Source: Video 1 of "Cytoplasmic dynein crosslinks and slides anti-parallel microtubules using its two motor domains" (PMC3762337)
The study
The authors use purified proteins, and in other experiments human cells, to ask how the minus-end-directed motor cytoplasmic dynein acts on microtubule networks such as the mitotic spindle, and which parts of the motor are involved.

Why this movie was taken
It is a cell-free assay with native dynein purified from rat brain. Red- and green-labelled stabilised microtubules (pig brain tubulin, GMP-CPP and taxol) were mixed and incubated with dynein, which had been reported earlier to bundle microtubules, then put into a streptavidin-coated flow chamber. The green microtubules also carry biotin, which fixes them to the coverslip; the red ones are not described as biotinylated. Overlapping red and green appears yellow. Dynein itself is not labelled. Buffer with 1 mM ATP was added and the chamber imaged by TIRF microscopy. Single merged two-colour panel; 111 frames over 551 s in total (about 5 s per frame if evenly spaced). No clock or scale bar in the frames shown; the exact moment of ATP arrival is not stated.

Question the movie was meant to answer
What, if anything, happens to the red and green microtubules of a dynein-containing bundle when ATP is supplied?

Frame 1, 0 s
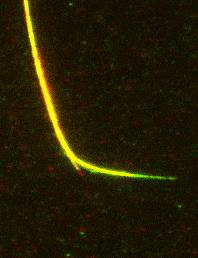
Native rat-brain dynein, itself unseen here, is probably holding many stabilised microtubules together in one cable. Each dynein is a dimer of AAA+ motor domains, and each motor grips the microtubule through a small binding domain at the tip of a stalk. Without ATP the motors bind tightly, in rigor; with ATP they cycle between release and rebinding and step toward the minus end. To bundle, a dynein must contact two microtubules, perhaps with one motor domain on each or with a motor on one and another site on its neighbour. If the cross-bridges stay engaged while stepping, ATP should make microtubules slide apart; if they simply let go, the bundle should loosen. Biotinylated microtubules are tethered to the coverslip and serve as the fixed track, so unbiotinylated ones are the likely movers. GMP-CPP and taxol suppress growth and shrinkage, so changes in overlap would not readily be explained by polymer dynamics.

The bundle is still compact: both populations overlap along most of its curved length, while the thin tapering end contains mainly biotinylated microtubules. A short spur splays from the bend. One frame cannot show whether ATP has arrived or sliding has begun, and filament polarity is unmarked.

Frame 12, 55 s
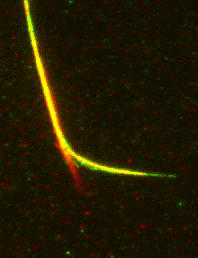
Dynein is now sliding unbiotinylated microtubules along the tethered ones, so ATP has evidently reached the bundle. The biotinylated microtubules keep the same course and tip, apart from a slow drift of the whole field, while the other population shifts along them. Its front in the tapering arm creeps toward the tip. Near the far end of the long arm the unbiotinylated signal thins, without being lost, as a denser group there slides away from the bend. At the bend, others push out steadily from the spur, probably because they are stiff and run straight on where the track curves. Their free ends look faint and blurred, as expected if they wave out of the thin TIRF layer. By 45 s another short end projects beside the bend.

Unbiotinylated microtubules thus leave the long arm in both directions, which simple release would not produce and which suggests that the bundle has mixed polarity. Sustained overlap suggests cross-bridges hold while motors step. The spur outruns the front in the arm, perhaps because drag or the number of engaged dyneins differs.

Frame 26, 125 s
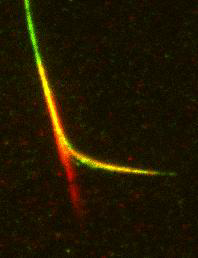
Dynein slides unbiotinylated microtubules apart in two opposite directions along the tethered long arm. At about 75 s a stripped gap opens in the arm and then widens at both ends. On one side a sharp trailing edge moves steadily toward the bend; on the other, a second group slides away from the bend, roughly twice as fast, until its edge leaves view near 125 s. That edge travels continuously, so these microtubules are transported and do not simply detach. Dynein steps only toward minus ends, so opposite movement on one stretch of track probably means that tethered microtubules of both polarities run side by side, each group following those it is best coupled to.

The spur extends by roughly the distance that the trailing edge retreats, brightening and straightening, so microtubules leaving the arm are probably feeding it. In the tapering arm the front creeps on more slowly and has almost stalled by about 100 s. The cargo is therefore several groups, not one rigid block; those that can leave straight at the bend may face less resistance.

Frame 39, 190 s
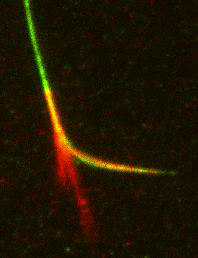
Dynein keeps driving the unbiotinylated microtubules past the bend at a fairly steady pace. Their trailing edge retreats down the long arm about as far as the main spur's tip advances, while the stripped biotinylated track holds its course. That edge stays sharp, so these microtubules probably move as a cross-linked group. By 190 s about three-fifths of the visible long arm has been stripped, yet sliding slowed little until the last few frames, suggesting that for most of this time motor number did not limit speed.

Beside the main spur, a second group of microtubules pushes out, first as a broad shoulder and by 180 s as a separate, shorter prong. The emerging cargo therefore splays, probably because stiff filaments leave at different angles with too few dynein cross-bridges to hold them together. A bright spot on the main spur barely moves from 160 s while the tip advances, so it may mark where filaments dip closest to the coverslip, or a fragment stuck there. In the tapering arm the front has nearly stalled, perhaps restrained by opposing polarity or tethering.

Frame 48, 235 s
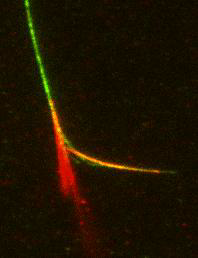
Dynein still drives unbiotinylated microtubules along the tethered track, but at only about half the earlier pace. The trailing edge now retreats toward the bend at roughly half its speed before 180 s, and the shorter prong lengthens by a similar modest distance; the longer one reaches the field's edge, so its tip no longer measures travel. Cross-bridges still transmit force as overlap shrinks, but fewer productive dyneins, more drag or opposing motors may be slowing the cargo. The abrupt thinning at 235 s is probably sharper focus, not compaction.

In the tapering arm, the unbiotinylated front scarcely moves. Near the bend, those microtubules increasingly separate from the biotinylated strands and meet the spur at a sharper angle, whereas they overlap farther along the arm. They may be a separate group that cuts across the curve, retained by dyneins or opposing polarity distally; sharper focus also makes the split clearer.

The bright spot on the long spur stays fixed relative to the coverslip as microtubules pass it, consistent with the suggested contact with the coverslip, but equally with a surface-stuck fragment.

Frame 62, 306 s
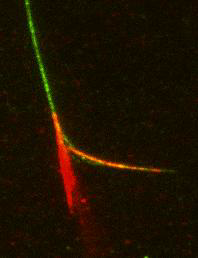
Dynein-driven sliding makes one last quick advance and then nearly stops. Between 235 and 245 s the trailing edge of the unbiotinylated microtubules jumps toward the bend and the shorter prong lengthens by a similar amount, several times faster than just before. The prong gains slightly more by about 260 s. Through 306 s both ends then only creep, by a few per cent of the distance already covered, although overlap remains above the bend.

The cargo stays attached with a sharp trailing edge, so it has been held back rather than released. Too few dyneins may be pulling productively over the shortened overlap, or opposing-polarity microtubules, non-stepping dyneins or a snag at the bend may be resisting. The burst suggests that such a restraint briefly gave way. Global ATP depletion seems less likely after such an abrupt change, but the movie cannot exclude it.

The long spur repeatedly brightens and fades, probably as its loose filaments swing through the TIRF layer. Its bright spot persists even when the spur fades, favouring a surface-stuck fragment. The tapering arm's front remains fixed; its weaker biotinylated signal is probably bleaching.

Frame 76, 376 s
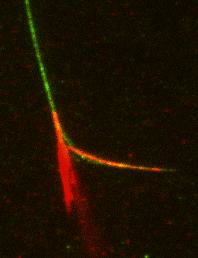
The unbiotinylated microtubules creep forward a little and then slip back, so the held bundle is not locked. Until about 335 s their trailing edge and the shorter prong's tip advance together by a small amount, far more slowly than in the main slide. Between about 345 and 365 s both return most of that way, while the tethered track stays still. Because the two ends move together, the group shifts as a unit and does not merely change shape. Dyneins probably still pull weakly against a restraint, such as opposing dyneins, non-stepping cross-bridges or a snag at the bend, and recoil follows when some let go. Weak pulling would mean that ATP has not run out, although loosening and elastic relaxation of a strained bundle could look similar. The tapering arm's front shows no clear change.

The long spur still sharpens and blurs, as its filaments probably fluctuate through the TIRF layer while held at the bend. The bright spot beside it dims but remains at the same place on the coverslip, supporting a stuck fragment that is bleaching.

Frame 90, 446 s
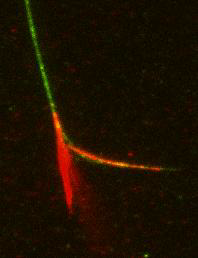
Dynein's cross-bridges hold the bundle together and probably still pull weakly. After their slip back, the unbiotinylated microtubules creep forward again: the trailing edge above the bend regains most of the lost distance by 446 s and the shorter prong's tip makes a smaller gain, while the tethered track does not move. The rate is less than a tenth of the main slide. Repeated slow advance in the same direction points to residual stepping against a restraint, though slow relaxation of a strained bundle is possible. Balanced motors, non-stepping cross-bridges or a snag could all supply that restraint. The tapering arm's front shows no clear change.

The free overhangs move far more. The long spur is well defined in some frames, as at 401, 416 and 436 s, and almost lost in others, as at 411, 421 and 446 s. It keeps returning within seconds along nearly the same course, which argues against detachment or bleaching and supports filaments anchored at the bend swinging through the TIRF layer. The overhangs therefore stay flexible while their overlapping bases remain held.

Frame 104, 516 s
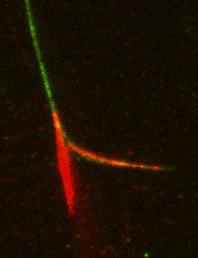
Dynein's cross-bridges still hold the unbiotinylated microtubules in place, and even the slow creep has almost died away. The trailing edge above the bend shows no sustained movement by 516 s, and the shorter prong's tip gains at most a trace. Because overlap remains, the cargo has not simply run off its track. The arrest still does not reveal whether balanced motors, non-stepping dyneins, a snag or falling ATP is responsible.

The long spur's free filaments keep fluctuating. They brighten and fade from frame to frame and on average lie slightly closer to the prong than before, but remain distinct from it below its tip. The spur therefore varies a little in angle as well as brightness, as expected for loosely held filaments pivoting from a fixed base. No clear prong lengthening accompanies the shift, so it is probably thermal or flow-driven rather than dynein transport. Nothing here shows dynein re-bundling the two.

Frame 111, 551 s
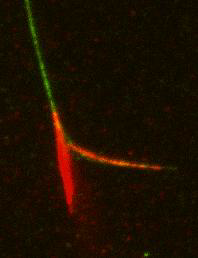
Dynein's cross-bridges keep the unbiotinylated microtubules held to the end of the movie, nearly five minutes after the last quick advance. Their trailing edge above the bend, the shorter prong's tip and the front in the tapering arm are all essentially unchanged at 551 s. Only the long spur fluctuates: it shows weakly beside the prong's tip at 521–526 s, nearly vanishes at 531 s, returns at 541 s and blurs again. It still moves independently of the prong, which argues against lasting re-bundling and fits loose filaments swinging through the TIRF layer.

Taken together, the bundle neither dissolved nor stayed static in ATP. Unbiotinylated microtubules slid in both directions along the tethered track, and the group heading for the bend did so for about four minutes while remaining attached. It then all but stopped with overlap left, making only a small creep, slip and creep. Dynein therefore probably links two microtubules while stepping, in a bundle of mixed polarity. The polarity of each filament, the part of dynein that holds the second microtubule, and the cause of the arrest remain unresolved here.

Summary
Each dynein is a dimer of ATP-driven motor domains that step toward microtubule minus ends. Dyneins that bridge two microtubules can hold a bundle together and, by stepping, slide one filament along the other. At 0 s the unbiotinylated and tethered biotinylated microtubules overlap along most of one curved bundle. By 55 s sliding is under way. At about 75 s a stripped gap opens in the long arm: one unbiotinylated group slides away from the bend and out of view by about 125 s, while the other retreats toward the bend and emerges past it, first as a long spur and by 180 s as a second, shorter prong. In the tapering arm, another front advances until about 100 s, then nearly stalls. Sliding toward the bend slows to about half speed from about 180 s, makes a quick advance at 235–245 s and all but stops by 260 s with some overlap remaining. The held group then creeps forward slightly, slips back at about 345–365 s, creeps forward again and is nearly still from about 450 s. The spur's loose filaments keep swinging. The biotinylated track stays fixed to the coverslip throughout; its apparent slow shift is drift of the whole field.

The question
With ATP, unbiotinylated microtubules slide lengthwise along the biotinylated ones while staying bundled. The movie answers this clearly for one bundle: overlap is nearly complete at 0 s, by 125 s bare track lies behind a sharp trailing edge while filaments protrude past the bend, and by 306 s this has gone further. Simple release would not give that matched retreat and protrusion, or two groups moving steadily apart. Dynein is the probable driver, as the only motor described, and stabilised filaments should not shift by growth or shrinkage. No ATP-free or dynein-free control is shown and ATP arrival is unmarked, so ATP dependence is inferred. The movie does not show polarity directly or how dynein grips two microtubules. A companion movie, in which GST-dimerised motor domains alone also extrude microtubules from a bundle, suggests that the motor domains can do both jobs.

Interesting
1. Sliding nearly ends with overlap left, and the held group then creeps, slips back by a few per cent of its total travel, and creeps again. Both its ends move together while the track stays still, so I am fairly sure of this small motion. Dyneins pulling against opposed motors, non-stepping cross-bridges or a snag could explain it. In companion movies a single microtubule moved by native dynein also pauses before its track's end, while one moved by GST-dimerised motor domains reaches the end, so a bundle is not needed for arrest. Fresh ATP, polarity-marked microtubules and active labelled dynein would help separate the causes.

2. Unbiotinylated microtubules leave the same stretch of track in opposite directions, the group moving away from the bend going about twice as fast. Mixed polarity is the likely reason, because dynein steps one way only. The opposite movement is clear; the polarity is inferred. Polarity-marked microtubules would test it.

3. The unbiotinylated microtubules near the bend split: one group leaves the track there, while another follows the tapering arm and stalls earlier. Filament stiffness, local polarity or dynein density could sort them. The split is clear, the explanation a guess. Comparing straight and curved tracks with marked polarity would test it.

